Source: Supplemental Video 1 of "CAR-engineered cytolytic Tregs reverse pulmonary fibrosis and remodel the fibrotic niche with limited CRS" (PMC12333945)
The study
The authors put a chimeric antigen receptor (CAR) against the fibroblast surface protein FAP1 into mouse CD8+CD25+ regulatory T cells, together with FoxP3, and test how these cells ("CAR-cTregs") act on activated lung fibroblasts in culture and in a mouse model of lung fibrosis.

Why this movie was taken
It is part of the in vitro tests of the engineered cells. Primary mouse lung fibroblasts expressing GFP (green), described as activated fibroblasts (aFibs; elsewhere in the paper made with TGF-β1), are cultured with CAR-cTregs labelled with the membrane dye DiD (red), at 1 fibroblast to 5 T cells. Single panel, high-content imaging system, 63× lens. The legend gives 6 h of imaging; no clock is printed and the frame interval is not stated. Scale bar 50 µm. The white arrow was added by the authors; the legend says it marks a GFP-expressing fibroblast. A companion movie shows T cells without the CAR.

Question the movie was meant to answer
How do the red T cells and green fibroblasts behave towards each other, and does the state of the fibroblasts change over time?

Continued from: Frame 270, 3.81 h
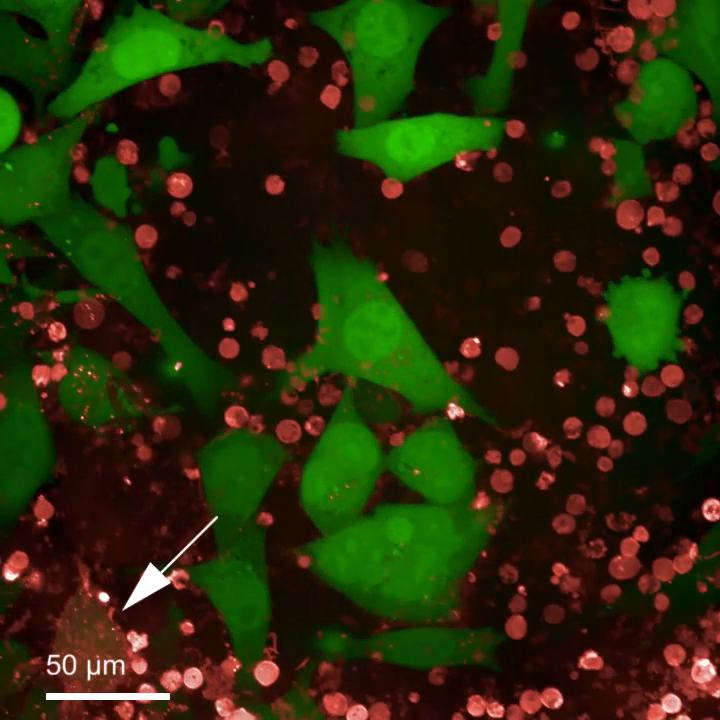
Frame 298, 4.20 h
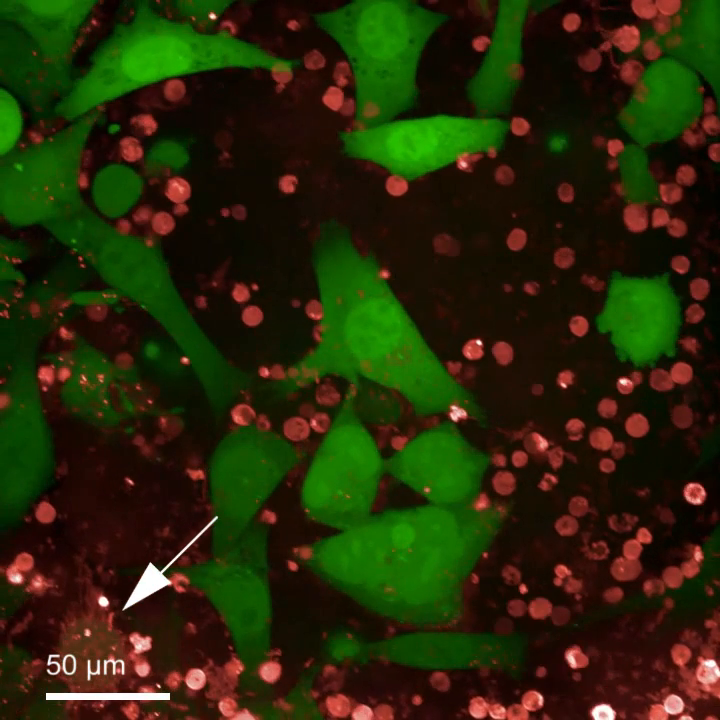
The newly flattened cell at the left loses its foothold: early in the interval its angular body snaps into a smooth sphere and stays round, still filled with GFP. Adhesion release under cortical tension would do this quickly, while its retained GFP argues against lysis. The separate GFP patch does not rejoin it but swells from a lobed piece into a soft oval, so a detached fragment, bleb or second cell is now likelier than the second foothold I proposed. T cells gather beneath the rounded cell later, after the rounding, so contact there did not obviously cause it.

The bright remains flare as one ball, then dim while lying clear of the long fibroblast's narrowing tail, so my engulfment reading looks wrong.

Near the arrow, the fibroblast's pointed top shrinks into a rounder body fringed with DiD-positive strands. These resemble retraction fibres, which supports continuing contraction; its GFP is now barely visible, making injury more plausible but not proven. The central group remains intact.

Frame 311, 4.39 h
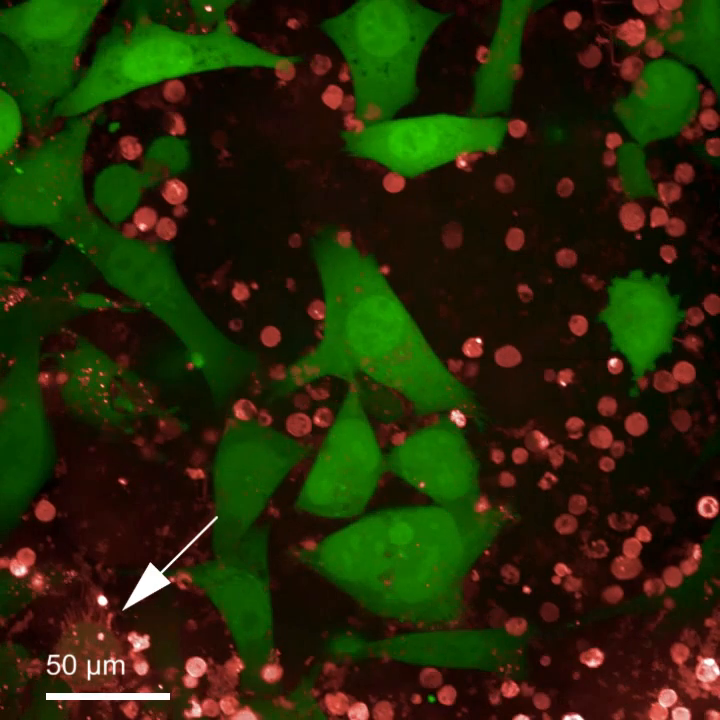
The fibroblasts keep turning contraction back into protrusion. The right-hand one changes most: its compact body tapers into a teardrop, with a small process growing from its lower end and a bead beyond the tip, while its upper edge stays spiky or knobbed. This fits actin-driven extension, or retraction that leaves a tether, more than lysis, because the GFP stays strong. Two CAR-cTregs, one dim and one with a bright DiD cap, already lie beside the spot where the process grows. The capped one moves away up the flank once it has formed, while the dim one stays at the process. A contact-linked protrusion is therefore possible, but chance proximity is too.

The sphere at the left loses its roundness and pulls out toward the separate GFP patch, so its rounding was reversible too. In the group, the middle fibroblast sharpens its top and lower corner while its right neighbour rounds off.

The bright remains flare, dim, then overlap the long fibroblast's tail; uptake stays unresolved. Near the arrow, the DiD-fringed fibroblast barely changes. Several CAR-cTregs look crumpled or ring-like, probably dying, so T-cell debris remains a credible source of that DiD.

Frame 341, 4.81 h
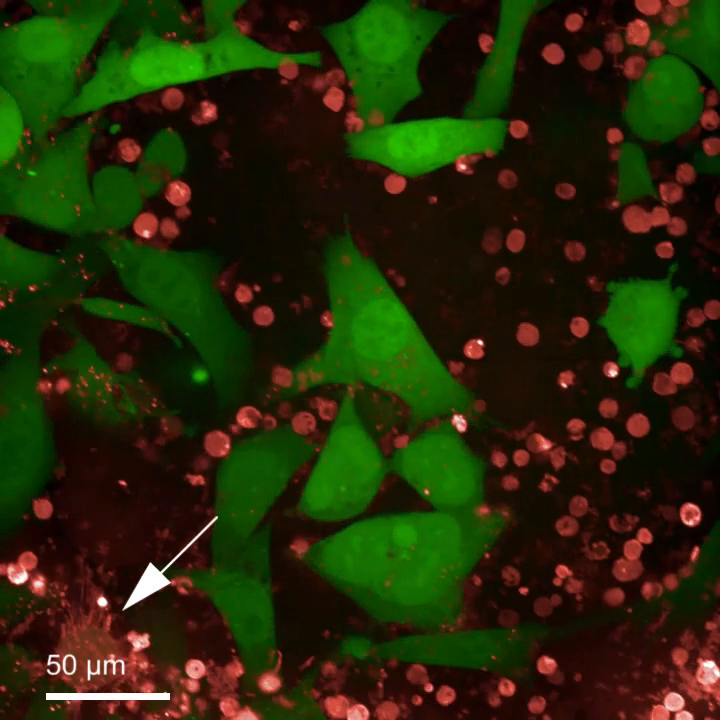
The long fibroblast at the left changes from a stretched strap into a broader cell. Its outer edge pushes into open space and raises a pointed corner, its nucleus shifts the same way, and the broad overlap with its upper neighbour thins as a dark gap opens. Actin-driven protrusion on one side with adhesion release at the rear would do this, so the cell is probably beginning to migrate. A slender GFP-positive process beneath it also lengthens and frays at its tip. The bright remains again lie clear of its tail, further weakening engulfment.

Contraction continues elsewhere. The right-hand fibroblast draws its teardrop back into a compact body with longer, knob-tipped projections, probably retraction fibres, although blebbing remains possible; its GFP stays strong. The upper-right fibroblast rounds up and separates from the GFP-positive piece below it.

Near the arrow, the DiD-fringed cell keeps its strands and barely visible GFP without a clear new step. Most CAR-cTregs stay round and nearly stationary, and none visibly kills a fibroblast.

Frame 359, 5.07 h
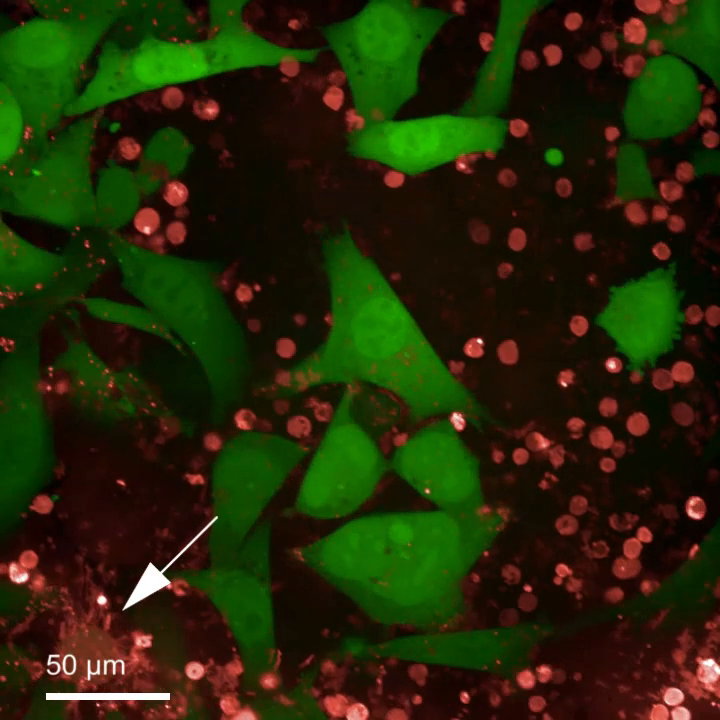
The right-hand fibroblast is rebuilding its edge again, which argues against progressive injury. Its long, knob-tipped projections, including the lower process, give way to a dense fringe of short spikes around a more angular, still GFP-filled body. Retraction fibres or blebs being reabsorbed while new actin-rich protrusions form would do this. Nearby CAR-cTregs mostly keep their places, so no new contact explains the switch.

The upper-left fibroblast stretches its thin tail to the top-centre fibroblast, while a gap widens between two overlapping fibroblasts at the left, fitting local adhesion gain and loss. In the group, a dim, rounded DiD-speckled outline appears beside the middle fibroblast's tip, possibly T-cell debris.

The bright remains vanish from the long fibroblast's tail. A GFP-bright sphere sharpens in open space toward the upper right, but a dim, blurred GFP body had hovered near that place for more than an hour. It is therefore probably a second loose cell or fragment settling into focus, not the remains floating over. Near the arrow, the DiD-fringed fibroblast shows no clear new step, so its fate remains unresolved.

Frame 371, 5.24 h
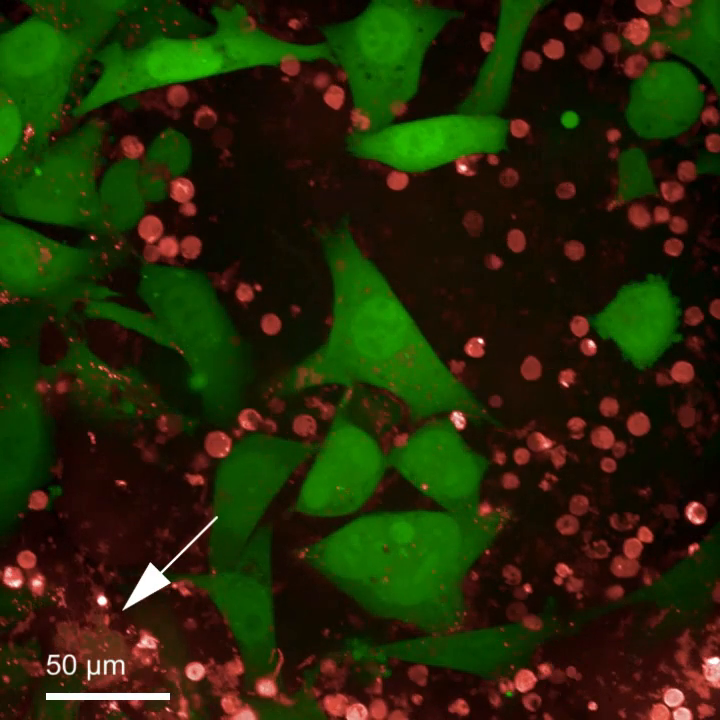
The long fibroblast at the left is now retracting rather than simply advancing. Its upper end squares off as it withdraws from its neighbour, then the body narrows and the gap widens, while its GFP and nucleus remain. Adhesion release under actomyosin tension would do this, either as rear detachment during migration or as plain contraction.

A GFP-bright ball reappears at its tail while the sphere toward the upper right is still present, which confirms that these are two separate bodies moving in and out of focus.

The upper-right fibroblast rounds into a near-sphere, probably losing more adhesions, but it keeps its GFP and no T cell clearly grips it. The right-hand fibroblast shortens its lower spikes, continuing its edge turnover, and the upper-left one thickens its link to the top-centre cell.

A patch of DiD now overlies a fibroblast at the left, perhaps T-cell membrane stuck to it or taken up. Near the arrow, the DiD-positive strands become less distinct and the faint body swells into smooth lobes. Blebbing of an injured cell would do this; a focus shift could contribute, and death remains unproven.

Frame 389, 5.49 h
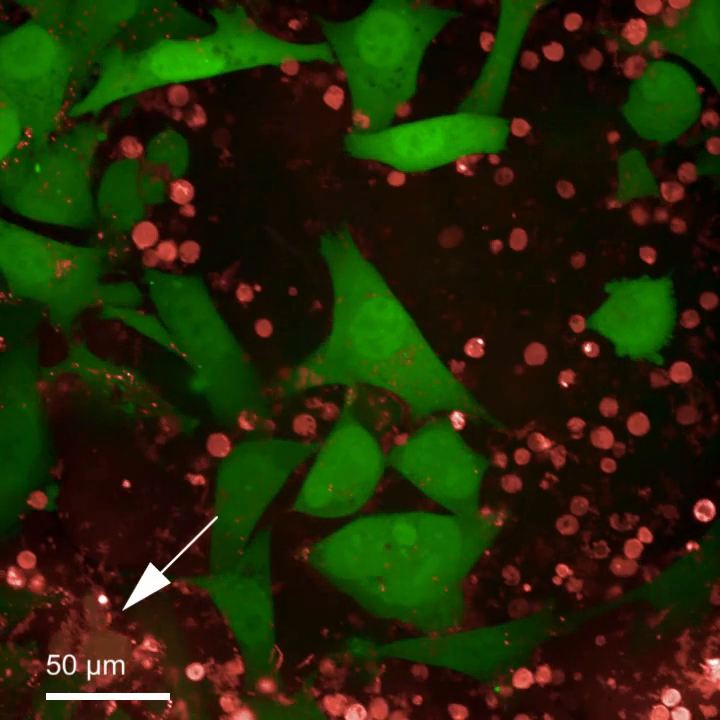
The right-hand fibroblast gains polarity. Its roughly rounded, spiky body becomes a wedge, with a squared upper corner, a knobbed lower projection and a narrow tip that still points at a CAR-cTreg already beside it. Uneven protrusion and retraction would do this. Its GFP stays strong, so this T-cell contact has not visibly breached its membrane. The central fibroblast likewise broadens its upper tip into a blunt, two-cornered edge, probably new protrusion.

At the left, the long fibroblast straightens into a narrow strap and the gap above its neighbour widens, so tension is still reshaping local contacts. The DiD patch on that neighbour now looks like scattered puncta, fitting membrane taken up or stuck on, though focus could contribute.

The free GFP-bright sphere drops from view, probably by leaving focus, as loose bodies here have done before. Near the arrow, the DiD-associated body changes shape again: one smooth dome dominates and a second rounded lobe stands above it. Large blebs on an injured cell would change this way. Focus or overlapping T-cell debris could also explain it, so death remains unproven.

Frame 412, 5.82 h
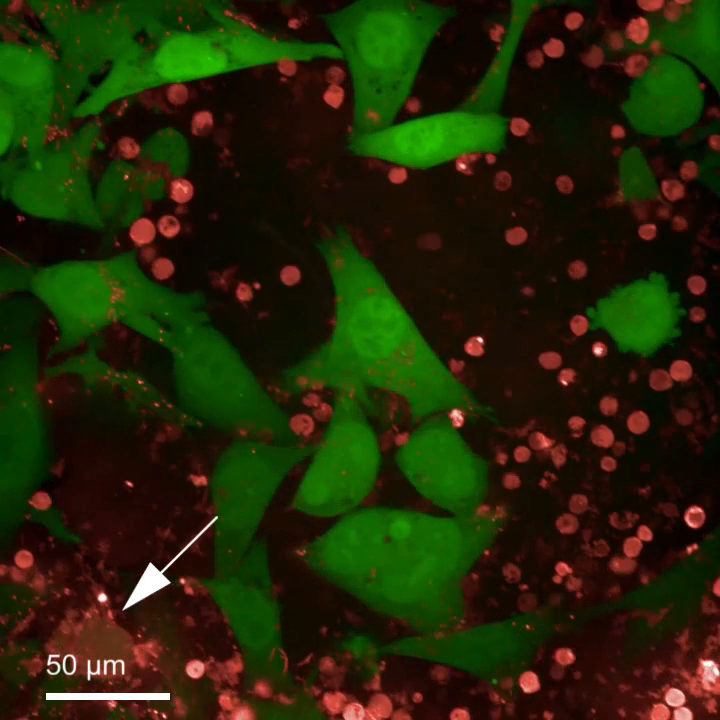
Two fibroblasts at the left renew their contact through active movement. The cell carrying the DiD patch advances into the gap left by the long fibroblast, first extending finger-like processes across its squared end, then shifting its body and nucleus the same way while its rear narrows to a tail. Front protrusion with rear contraction would do this. Its DiD puncta travel with it, clustered beside the nucleus, so they are attached to or inside the cell, and uptake into vesicles is now likelier. The long fibroblast becomes a spindle and keeps its GFP.

The right-hand fibroblast loses its wedge and the tip facing the CAR-cTreg, becoming rounder with knobs all around. Retraction or blebbing would fit, but it stays GFP-bright, so lysis is not evident.

The free sphere briefly reappears in the same area, again fitting movement through focus. Near the arrow, the upper lobe disappears, a side lobe comes and goes, and the body becomes one broad, DiD-tinged dome. Lobes that form and merge back fit blebbing better than fragmentation. The cell is probably injured, but overlap and focus keep its fate uncertain.

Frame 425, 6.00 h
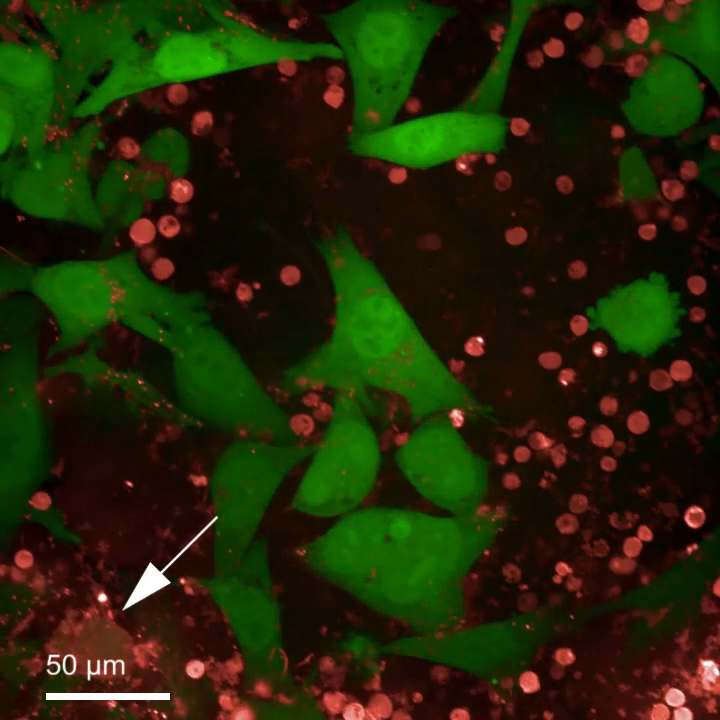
No new cell behaviour can be read from this interval. Even the right-hand fibroblast's knobs and the DiD puncta beside the nucleus at the left, which changed readily before, stay exactly in place, so this is one image repeated, not fibroblasts becoming quiescent.

The state at the end is therefore the one reached at 5.82 h. Most fibroblasts in view remain attached and GFP-filled, many with visible nuclei, so the CAR-cTregs have not caused widespread lysis. This does not exclude CAR signalling, suppression or slower apoptosis, because GFP reports none of these directly.

The fibroblast near the arrow is the exception: DiD-bright T-cell bodies lay on its margin, it became DiD-coated in one step while losing part of its GFP, and it later contracted and formed rounded lobes. Injury after membrane transfer or debris binding is the likeliest reading. The contact came first, but no lethal act was imaged and no death marker is present, so killing is unproven.

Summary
Activated fibroblasts hold their shape by balancing actomyosin tension against adhesions. CAR-cTregs should recognise FAP1 on them and could suppress or kill, but only shape, GFP retention and T-cell membrane dye are visible here, in 42 images about 8.5 minutes apart. From 0 to about 1.8 h, most fibroblasts attached and spread despite nearby T cells. From about 2.5 h, local retraction and re-extension dominated. Several cells rounded and recovered. One fibroblast emerged from beneath the group and migrated away, at roughly 10 µm per hour from 3 h. Two at the left moved and renewed contact by 5.8 h. Most stayed GFP-filled.

CAR-cTregs mostly remained round and nearly stationary, and some later looked crumpled. DiD puncta lay on or in intact fibroblasts from about 1.2 h and became commoner after 3.2 h. One faint fibroblast near the arrow differed. It spread until 1.84 h with DiD-bright T-cell bodies on its margin from 0.57 h. By 2.12 h DiD coated it in one step and its GFP fell by roughly a third. It held its shape until about 3.5 h, retracted from 3.7 h, left DiD-positive strands and formed changing smooth lobes after 5 h. The 6.00 h image repeats the 5.82 h one.

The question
The movie answers this partly. Stable proximity without visible injury is the common outcome (compare 0.00, 1.84 and 5.82 h), and most fibroblasts spread, then remodel while retaining GFP. Only the cell near the arrow shows a plausible harmful sequence: contact, DiD coating with partial GFP loss, contraction and lobing (0.57, 2.12, 3.81 and 5.49 h). The authors' legend calls this contact-dependent apoptosis. Contact does come first, but no death marker is imaged, and the late retraction suggests the cell was not simply lysed when dye arrived. Two companion CAR movies also show fibroblasts becoming broadly DiD-stained, in one starting beneath attached T cells. The no-CAR movie shows one DiD-coated, GFP-positive cell at its field edge from about 2.6 h, besides blebbing fibroblasts and DiD puncta. None of these signs alone proves a FAP1-dependent effect, and GFP reports neither deactivation nor apoptosis.

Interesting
1. Intact fibroblasts collect DiD puncta, and one cluster travels with its cell beside the nucleus (5.24–5.82 h). Tumour cells can take membrane proteins from CAR-T cells by trogocytosis (PMC10749292), so the same direction of transfer is possible here; engulfed debris is another source. Puncta without the CAR suggest that FAP1 binding is not required. Optical sections with a lysosome marker, uptake inhibitors and conditioned medium from DiD-labelled T cells would test this.

2. One fibroblast becomes DiD-coated within about 8 minutes and contracts only 1.5 h later. Membrane fusion or transfer at the T-cell contact, or a partly leaky membrane, could explain the step. I am confident of the order, not of the cause. A viability dye, a caspase reporter, live FAP1 staining and more no-CAR fields would separate these.

3. The right-hand fibroblast cycles between spikes and rounded knobs for nearly three hours without losing GFP. Similar knobbed, GFP-bright cells occur without the CAR, so reversible blebbing need not come from CAR recognition. An actin reporter, annexin V and ROCK inhibition, with and without T cells, would help.

